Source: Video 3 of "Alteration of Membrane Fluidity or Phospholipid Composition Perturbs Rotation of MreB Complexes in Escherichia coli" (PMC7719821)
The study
The authors film fluorescently tagged MreB (bacterial actin) and RodZ, two proteins of the Rod complex that makes cell-wall peptidoglycan, in live E. coli whose membrane lipid composition or fatty acids have been altered, and measure how the proteins behave.

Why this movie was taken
It belongs to a set comparing wild-type cells (strain RU1184) with cells lacking the anionic phospholipids phosphatidylglycerol and cardiolipin (strain RU1185). Both strains carry MreB-mCherry and sfGFP-RodZ. This file is a single panel in magenta, most likely the MreB-mCherry channel. From the file order the cell is probably the lipid-lacking strain, but the file has no caption and the strain is not labelled, so this is unsure. Cells were on an M9 agarose pad and imaged every 10 s; the printed clock (min:s) runs from 00:00 to 02:00. No scale bar is visible in the frames.

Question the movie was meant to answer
Where is the tagged protein in the cell, and does its position change over two minutes, and how?

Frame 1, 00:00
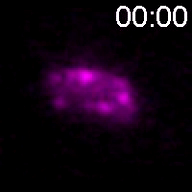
This *E. coli* cell carries tagged MreB (most likely the MreB-mCherry channel), the bacterial actin that helps it build a rod-shaped wall. In other work, MreB forms short antiparallel double filaments that bind the inner face of the cytoplasmic membrane through an amphipathic helix. RodZ couples them to the Rod complex, whose RodA and PBP2 polymerise and cross-link new peptidoglycan. Synthesis pushes the filaments around the circumference, so patches normally cross the cell's width over tens of seconds to minutes. Anionic phospholipids are thought to affect where MreB binds, and the experiment asks whether losing phosphatidylglycerol and cardiolipin changes its placement or motion. This cell probably lacks them, but the strain is unconfirmed.

At this moment MreB is clustered in discrete patches: the strongest lies on one long flank, others lie on the opposite flank and close to one end, and fainter ones mark the other end. Most sit near the cell outline, as expected for membrane-bound assemblies, though each spot is blurred by diffraction and could hold several filaments. The weaker signal between them probably combines unassembled MreB with out-of-focus filaments. Patches near the ends are notable because wild-type MreB usually avoids the poles, but one fluorescence outline cannot establish true polar binding. Motion cannot yet be judged.

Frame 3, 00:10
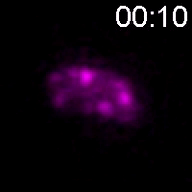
The MreB assemblies hold their places over these ten seconds: the strongest flank patch, the one on the opposite flank and the one near the end all remain within a fraction of a patch width of where they were. Membrane-attached clusters therefore persist on this timescale, whereas freely diffusing monomers would probably have left a patch-sized spot within about a second.

Persistence does not yet mean the filaments have stalled. In other work, *E. coli* Rod complexes and MreB move at roughly 10 to 40 nm/s (PMC7089770), so ten seconds could bring a shift barely larger than the optical blur. Circumferential motion at the flanks would also run largely along the viewing axis, changing brightness more than position.

The signal of the whole cell falls by about a fifth while the three patches lose less than a tenth, so the haze between them thins and the patch next to its brighter neighbour near one end stands out more clearly. Because the background outside the cell falls too, a change of focus or intensity is likelier than MreB moving from the haze into the patches.

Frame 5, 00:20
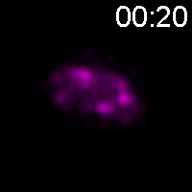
MreB keeps its three main sites, but the cluster on the long flank dims and smears while the others hold together. It loses about a quarter of its signal, ending level with the end patch, as its weaker neighbour along the membrane gains slightly. Its centre shifts by less than a patch width. The opposite-flank patch has kept nearly all of its brightness, so uniform bleaching cannot explain the difference. Filaments sharing the flank spot could be moving apart, some crossing onto the upper or lower membrane.

A passing change in focus or tilt is the more likely cause. The whole MreB signal drops by about a quarter in these ten seconds, and in the companion RodZ movie, which appears to show the same cell, the RodZ signal nearly halves at the same moment, with its flank spot stretched inward too. Two proteins with different tags dimming together point to the optics rather than to loss of MreB subunits.

Near the end, the two neighbouring patches stay in place and still form a short arc following the cell edge, which fits continued membrane attachment. Across twenty seconds no patch has visibly travelled across the cell's width.

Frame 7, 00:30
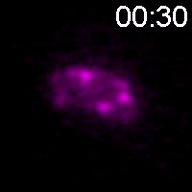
MreB stays anchored at the same sites. The flank, opposite-flank and end patches all remain within a fraction of a patch width of their positions ten seconds ago, and none has crossed the cell. The flank cluster is compact and bright again, as expected if its dip at 00:20 was mostly focus or intensity fluctuation. Signal has risen in all the main patches and even in the background outside the cell, and RodZ in the companion movie rises at the same time, so the brightening cannot be read as new MreB assembly, and the earlier dimming need not have been bleaching.

Beside the flank cluster, a weaker shoulder runs along the membrane toward the end with the fainter spots, probably a neighbouring filament group blurred into it. Thirty seconds of near-fixed positions would suit slow or paused filaments, but circumferential movement along the viewing axis, or filaments replacing one another within a patch, could still be hidden.

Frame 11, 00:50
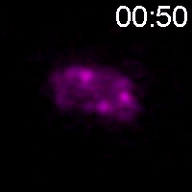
MreB is still held at the same three sites, and after fifty seconds that persistence says more than it did. The flank, opposite-flank and end patches have each stayed within a fraction of a patch width. At the wild-type speeds known from other work, a steadily moving filament would have covered about half a micrometre or more by now, a large part of a cell width. Motion along the viewing axis, which I raised as a way to hide movement, is therefore a weaker explanation, though not excluded.

Stationary assemblies, perhaps uncoupled from active wall synthesis or clustered because of the altered membrane or the tag, now fit better. Pausing is another possibility: in other work, single PBP2 molecules in *E. coli* switch between immobile and moving states (PMC7089770), and in the companion movies of another cell, probably wild type, one flank patch also moves less than a patch width in its first fifty seconds. Filaments replacing one another at favoured membrane sites remain possible too.

All three patches are dimmer than at 00:30, so bleaching or focus is likelier than local disassembly. The weaker neighbour at the end dims along with the whole cell, which is no sign of local loss.

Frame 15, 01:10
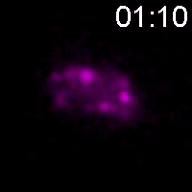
MreB keeps its assemblies at the same three membrane sites through 70 seconds, so this cell still shows no sign of filaments being carried around its girth. The flank and end patches have barely shifted and are about as bright as at 00:50, while the total signal of the cell has slipped a little further, to about two thirds of its starting value. Slow bleaching under brief focus changes fits that decline. The opposite-flank patch faded at 01:00 and has only partly recovered while its neighbours stayed bright. It may be losing or exchanging subunits, but a slight tilt in focus could do the same.

At the far end, two weak spots, one at each corner with a darker interior between them, stand out more sharply again. They lie where the faint spots were at 00:00, and weak peaks could be found there in the frames between. These are probably small MreB clusters held near the pole, whose contrast varies with focus, rather than new assembly.

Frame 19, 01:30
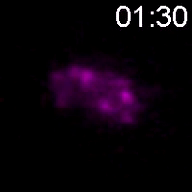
MreB stays at its three established membrane sites through ninety seconds, so its filaments still show no net travel around the cell. All three patches dim by 01:20 with little movement, as the whole cell does. The opposite-flank patch then regains a little, and its share of the cell's total signal hardly changes across these twenty seconds, so the progressive subunit loss I considered at 01:10 is less likely. The flank cluster and its shoulder separate most clearly at 01:20, supporting two neighbouring filament groups held side by side, although slightly different focus could also resolve them.

The two weak spots at the far end are less distinct but remain at the same corners. At the other end, the one with the bright patch, a faint patch stands out at the corner beyond the opposite-flank site, where signal was weak and poorly resolved before. Its contrast roughly doubles within ten seconds while the rest of the cell changes little. MreB may be gathering on the membrane there, but nothing visibly travelled to it from a neighbouring patch, and one frame cannot separate local assembly from filaments coming into focus.

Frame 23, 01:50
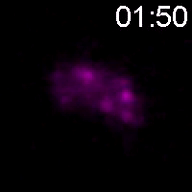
MreB now appears to occupy a further site. The corner patch at the end with the bright patch, which I treated cautiously at 01:30, is present through 01:40 and 01:50 in almost the same place, and is now about as strong as the opposite-flank patch. Three consecutive time points make flicker unlikely. Local assembly or capture of MreB on the membrane is plausible, although filaments drifting into focus could still explain it. The companion RodZ movie shows no matching RodZ spot there, but that signal is by now very dim. The opposite-flank patch dims at 01:50 as this one holds, but it has dipped and recovered before, and no spot moves between them, so I would not infer transfer.

The flank and end assemblies remain fixed. MreB's pattern in this cell thus seems to change by signal appearing or fading in place rather than by patches travelling, which still fits stalled or slowly exchanging filaments.

The flank cluster and its shoulder merge again, so their clearer separation earlier was probably focus. The far-end spots vary in contrast but keep to the same two corners, so weak MreB sites probably persist there as well.

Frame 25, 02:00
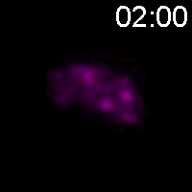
MreB finishes the two minutes anchored at the three sites where it began, with no patch seen crossing the cell. Each site has shifted by about a third of a patch width at most, largely in a shared direction that suggests the cell itself drifted. At even 10 nm/s, the slow end of wild-type speeds from other work, a steadily moving filament would have covered over a micrometre, more than a typical cell width. Stalled assemblies, or filaments exchanging subunits at fixed membrane sites, therefore fit best.

The opposite-flank patch recovers again, nearly matching the end patch, while the flank cluster dims only as much as the whole cell. The flank dimming therefore needs no local cause, but the recovery cannot be bleaching; focal tilt or subunit exchange could explain it.

The newer corner patch spreads along the cell edge and dims, again in step with the cell, so it has kept its share of the signal and still looks like a held site.

MreB near the end and the lack of travel would suit disturbed placement and uncoupling from wall synthesis. Companion movies of another cell, probably wild type, show patches that do travel, but the strains must be confirmed and more cells compared before missing anionic lipids are blamed.

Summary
MreB filaments bind the inner face of the cytoplasmic membrane and, in other work, are driven around the girth of *E. coli* by Rod-complex wall synthesis, distributing new peptidoglycan along the rod. In this cell, MreB (most likely the channel shown) sits in discrete patches near the cell edge: one on a flank, one on the opposite flank and one near an end. All three are present at 00:00 and still recognisable at 02:00, having shifted by about a third of a patch width at most, largely in a shared direction that suggests whole-cell drift. Total signal falls to a little under half by 02:00, so bleaching contributes, with a brief focus or intensity dip at 00:20 that the companion RodZ movie shares. Beyond that decline, the opposite-flank patch fades and recovers from 01:00 onward, and a corner patch stands out from 01:30 and keeps its share of the signal to 02:00. Two weak spots stay at the corners of the far end. Stalled filaments, or subunits exchanging at fixed sites, fit best.

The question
The movie answers this for one cell. The tagged protein forms patches near the membrane, on both flanks and near the ends, over weaker diffuse signal (00:00). The main patches do not travel: 00:00, 00:50 and 02:00 show the same three sites, and what changes is their brightness and, from 01:30, a patch at one corner. The pattern here stays nearly the same over any 60 seconds (correlation 0.87). In the companion movies of another cell, probably wild type from the file order, it is largely lost (0.26 for MreB, 0.35 for RodZ, though that MreB bleaches heavily), and a RodZ patch moves more than two patch widths across the cell between about 00:50 and 01:40. So the same kind of imaging can reveal travel. The limits are one focal plane, 10-second sampling, one cell of each kind, no scale bar here, and unconfirmed strains and channel. The lack of anionic lipids cannot yet be named as the cause.

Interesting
The MreB patch near the end has no matching RodZ spot in the companion RodZ movie, which appears to show the same cell, while the flank cluster does. MreB held at the end without RodZ might be uncoupled from wall synthesis. Confidence is moderate for the mismatch, low for the meaning, because focus could differ between channels. Image both channels together in z-stacks.

The opposite-flank patch brightens between 01:50 and 02:00 as the rest of the cell dims, which could mean local subunit exchange. Confidence is low, as focus may contribute. Photobleach single patches and measure recovery, with a membrane dye as focus control.

The flank cluster and its shoulder repeatedly appear as neighbours (00:50, 01:20), and RodZ also marks both places. Fixed membrane domains, or RodZ, could hold filament groups side by side. Confidence is moderate that there are two groups, low on mechanism. Use super-resolution imaging, and compare with mecillinam, which inhibits PBP2, to test whether the wall machinery holds them.

